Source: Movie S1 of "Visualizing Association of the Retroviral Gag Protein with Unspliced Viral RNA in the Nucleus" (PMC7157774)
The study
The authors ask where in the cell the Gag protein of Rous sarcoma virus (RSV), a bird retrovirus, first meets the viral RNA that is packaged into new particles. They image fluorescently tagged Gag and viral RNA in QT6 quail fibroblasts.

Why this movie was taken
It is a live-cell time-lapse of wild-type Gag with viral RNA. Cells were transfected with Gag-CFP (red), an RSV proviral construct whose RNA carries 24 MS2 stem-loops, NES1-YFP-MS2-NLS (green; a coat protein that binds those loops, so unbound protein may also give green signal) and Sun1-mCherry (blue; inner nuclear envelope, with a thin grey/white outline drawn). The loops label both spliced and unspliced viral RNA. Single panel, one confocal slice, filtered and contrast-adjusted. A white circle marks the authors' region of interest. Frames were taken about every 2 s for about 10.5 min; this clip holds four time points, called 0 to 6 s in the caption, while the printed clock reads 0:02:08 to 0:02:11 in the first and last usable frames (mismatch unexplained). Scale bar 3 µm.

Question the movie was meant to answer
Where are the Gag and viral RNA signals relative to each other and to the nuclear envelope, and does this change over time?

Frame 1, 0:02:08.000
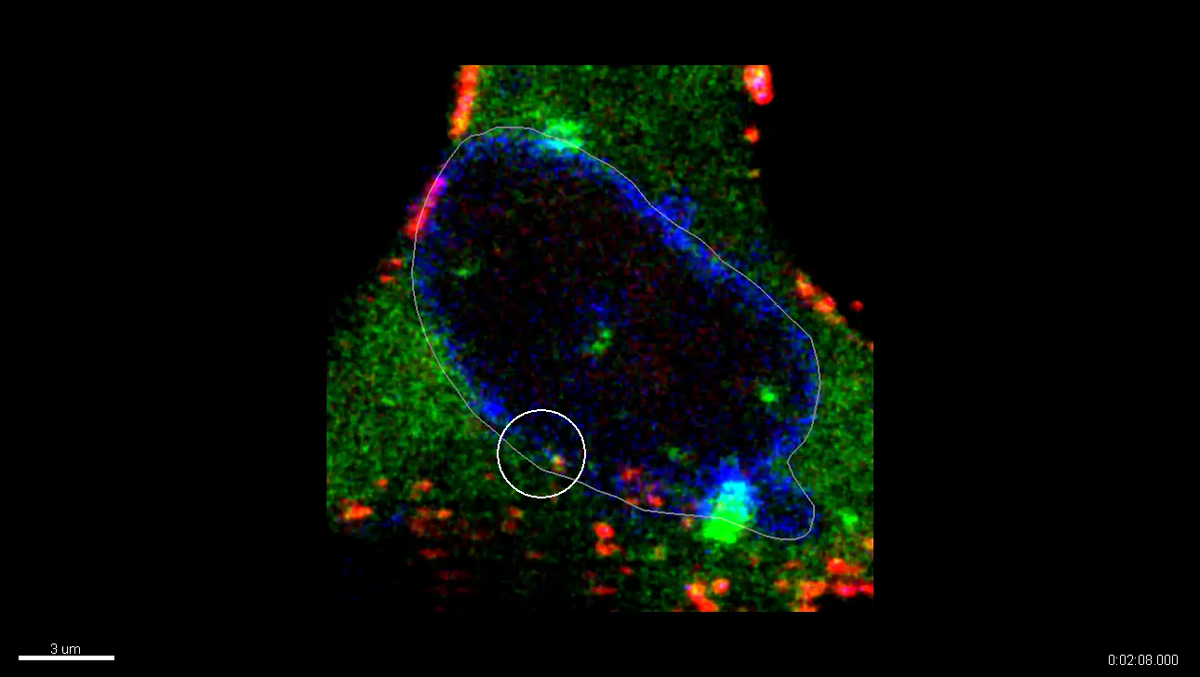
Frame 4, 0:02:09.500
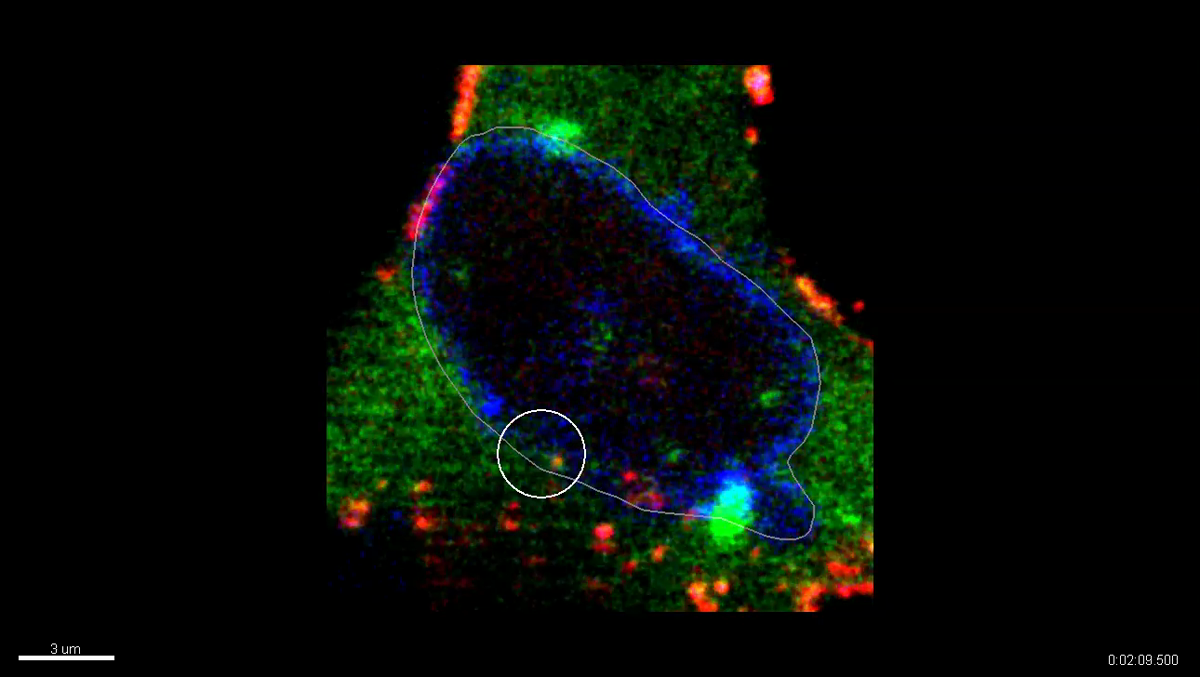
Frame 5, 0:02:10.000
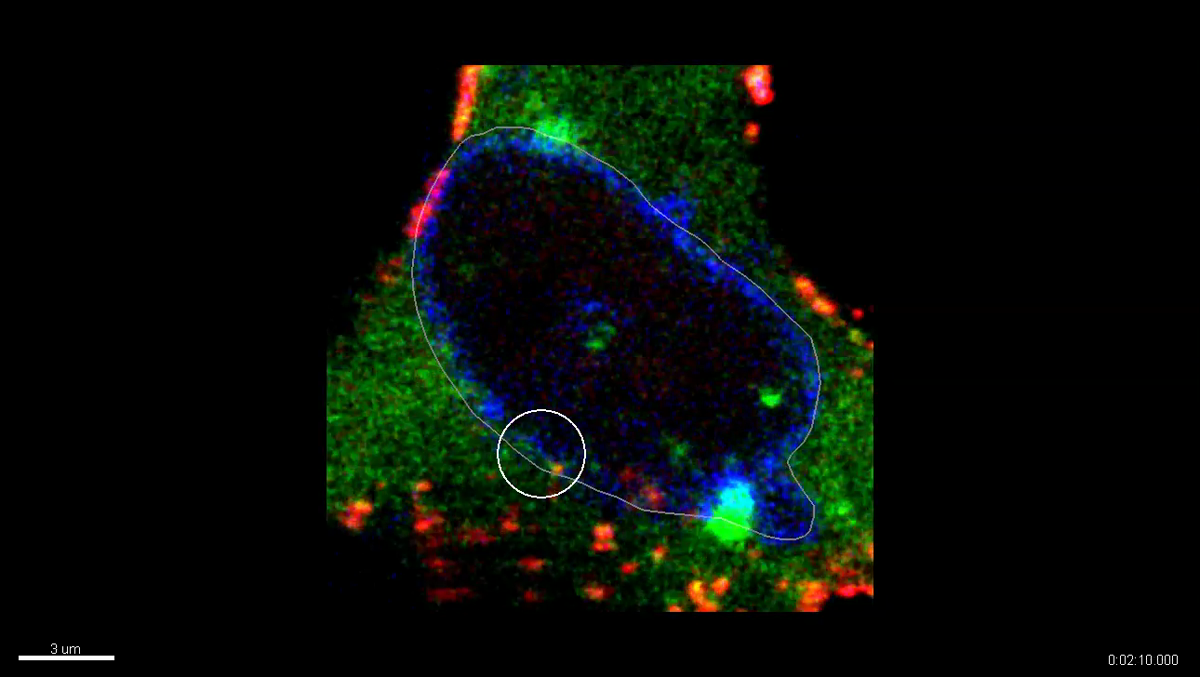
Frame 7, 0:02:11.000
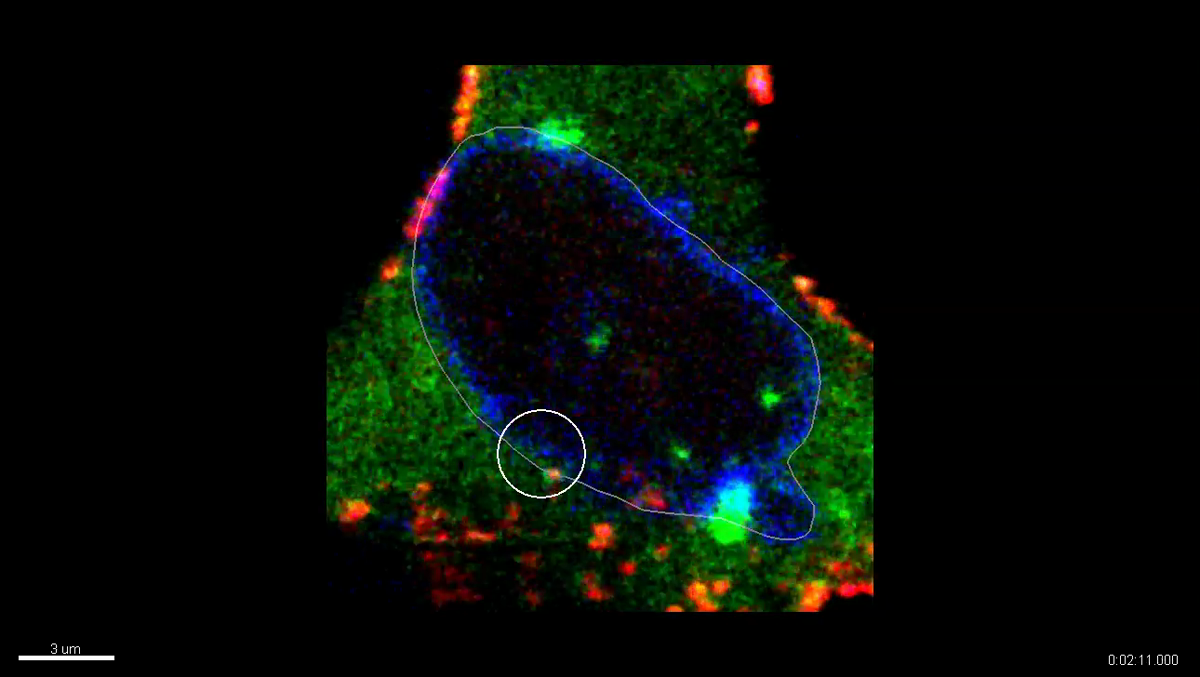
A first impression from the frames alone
A large two-part coat-protein body joins a Sun1-rich inner portion to a Sun1-free cytoplasmic portion, without obvious Gag. The brightest coat-protein accumulation crosses the drawn envelope. Its inner part overlaps strong Sun1 and its outer part lacks Sun1, with little change between frames. It is too large for a single pore-sized particle. It could be viral RNA held up at the envelope, RNA–protein cargo in an envelope fold or bud, aggregated coat protein trapped between its import and export signals, or a patch of overexpressed Sun1. If it contains RNA, the lack of Gag beside Gag-positive border foci would suggest a separate or stalled export route.

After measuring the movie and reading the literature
Two-part RNA-reporter body at the nuclear edge
In one transfected quail cell, the protein used to light up viral RNA forms a lump about two micrometres long, partly overlapping a patch of nuclear-membrane protein and partly outside it with no build-up of viral Gag protein, but no test shows whether the lump holds viral RNA or only clumped reporter.

What is missing comes first: no RNA FISH on this body, no loop-free control with this export-signal-bearing coat protein, no Sun1-free cell and no electron microscopy. The composition and cause of the body are therefore untested, and the claim is limited to one cell.

In that cell the body is real. It appears in all four distinct S1 images and all four S2 images, covers about 2 um2 and is about 2.1 by 1.3 um in S1. Its inner part overlaps strong Sun1 and its outer part almost none, under similarly clipped green. Saturated green pixels often carry no blue, so leakage cannot make the Sun1 half. Gag is not concentrated in it: with the outline masked, red is 5-11 against 14-20 in the surrounding cytoplasm. Still, small Gag foci lie close by and the authors' colocalization spots fall on it in three of four S3 frames.

Two measurements run against the simplest story of an inert clump. Between S1 and S2 the Sun1-overlapping area fell from about 1.0 to 0.63 um2 and the Sun1-free area rose from 0.72-0.90 to 0.99-1.11 um2, while rim Sun1 elsewhere barely changed; a focus or tilt change could do this. And a second, smaller body on the upper rim brightened and has slightly raised red. The drawn envelope line cannot decide crossing, since it differs between clips.

Reporter accumulation against overexpressed Sun1 membrane remains the leading reading, at only about 45%. The one other live cell has a large Sun1 patch and no such body, so Sun1 patches form without it, but that cell carries a different provirus. The no-loop control is diffuse but uses another coat protein. A viral RNA accumulation is close behind at about 37%: in infected cells FISH shows large unspliced-RNA foci, one at the nuclear edge (Fig 4B), CTE-bearing genomes coalesce at the nuclear membrane and MTOC, SUN1 binds NXF1-mRNPs, and the authors' Discussion cites Gag-independent Tap/Dbp5 export. The rim-burst and bud readings fit less well.

The paper displays the body in Fig 2Ba, unmarked, and the Results, Discussion and Methods passages read do not mention it. Compared with PMC4829213, all that is left as new is the Sun1-positive and Sun1-free partition of one body in one cell. That is a lead, not a finding. FISH for spliced and unspliced RNA, with NES1-YFP-MS2-NLS in loop-free cells with and without Sun1-mCherry, would decide it.

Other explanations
(1) Accumulation containing viral RNA at the envelope or MTOC, about 37%, inferred. For: coat protein marks loop RNA in this study; Fig 4B shows large FISH-positive RNA foci, one at the nuclear edge; CTE-bearing HIV-1 genomes coalesce at the nuclear membrane and MTOC; SUN1 binds NXF1-mRNPs; RSV mRNA is reported to use Gag-independent Tap/Dbp5 export (source Discussion). Against: no FISH here; the Fig 4B focus co-localizes with Gag whereas this body does not concentrate it; two bodies 13 um apart fit poorly with one MTOC; S6 lacks a body.
(2) Transcription burst at the rim, about 7%. For: RSV bursts lie within 1 um of the rim (95 of 95). Against: much of the body is on the Sun1-free cytoplasmic side.
(3) Envelope bud or herniation with RNP, about 6%. For: neck position; Sun1-free share grew. Against: no membrane signal around the outer part, and focus change explains the growth equally well; no EM.
(4) Spectral leakage making the Sun1 half, about 3%. Against: many green-saturated pixels have blue 0-20 and Sun1 extends past green; the reverse leakage is unlikely because the S6 Sun1 patch has little green. No single-label control exists.
(5) Noise or spliced frames, about 2%. Against: four different images.

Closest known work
PMC4829213 (passages opened), nearest: MS2-YFP-labelled HIV-1 genomes with 4xCTE coalesce at the nuclear membrane and cluster at the MTOC. Same: large MS2-labelled accumulation at the nucleus. Differs: HIV-1/M-PMV elements, HeLa, MTOC markers and RNA dependence tested. Left as new: only the partition of one RSV-reporter body into Sun1-overlapping and Sun1-free parts.
PMC12421996 (passages opened): same laboratory, same reporter; RSV RNA bursts near the rim and Gag-RNA crossing. Differs: nuclear bursts and small foci; no straddling body in passages read.
PMC5567243 (passages opened): SUN1 binds NXF1-mRNPs. Differs: no retrovirus.
PMC3397357 (passages opened): review reporting FIV Gag with genomic RNA on the cytoplasmic face of the envelope. Differs: Gag present.
PMC4671610 and PMC6351838 (not opened; abstracts): annulate lamellae, and mRNA accumulating with envelope invaginations in tau models; leads only.

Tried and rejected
- My first description of the body as static: withdrawn. The two-part shares changed from S1 to S2 with rim Sun1 elsewhere nearly unchanged.
- My first red values (11-15) included outline pixels; with the outline masked the lower body is below its cytoplasmic surround. The upper body is slightly above its surround.
- YFP-to-mCherry leakage for the Sun1 half: rejected. mCherry-to-YFP: unlikely.
- Drawn outline as evidence of crossing: dropped.
- S2-S4 as independent repeats: rejected, same cell.
- Clock mismatch: S1 and S2 clocks differ by 29 s, captions by 58 s, so the clock seems to run at half speed (inference).
- Search for a published coat-protein aggregate of this kind: nothing relevant, so that reading has no literature support.

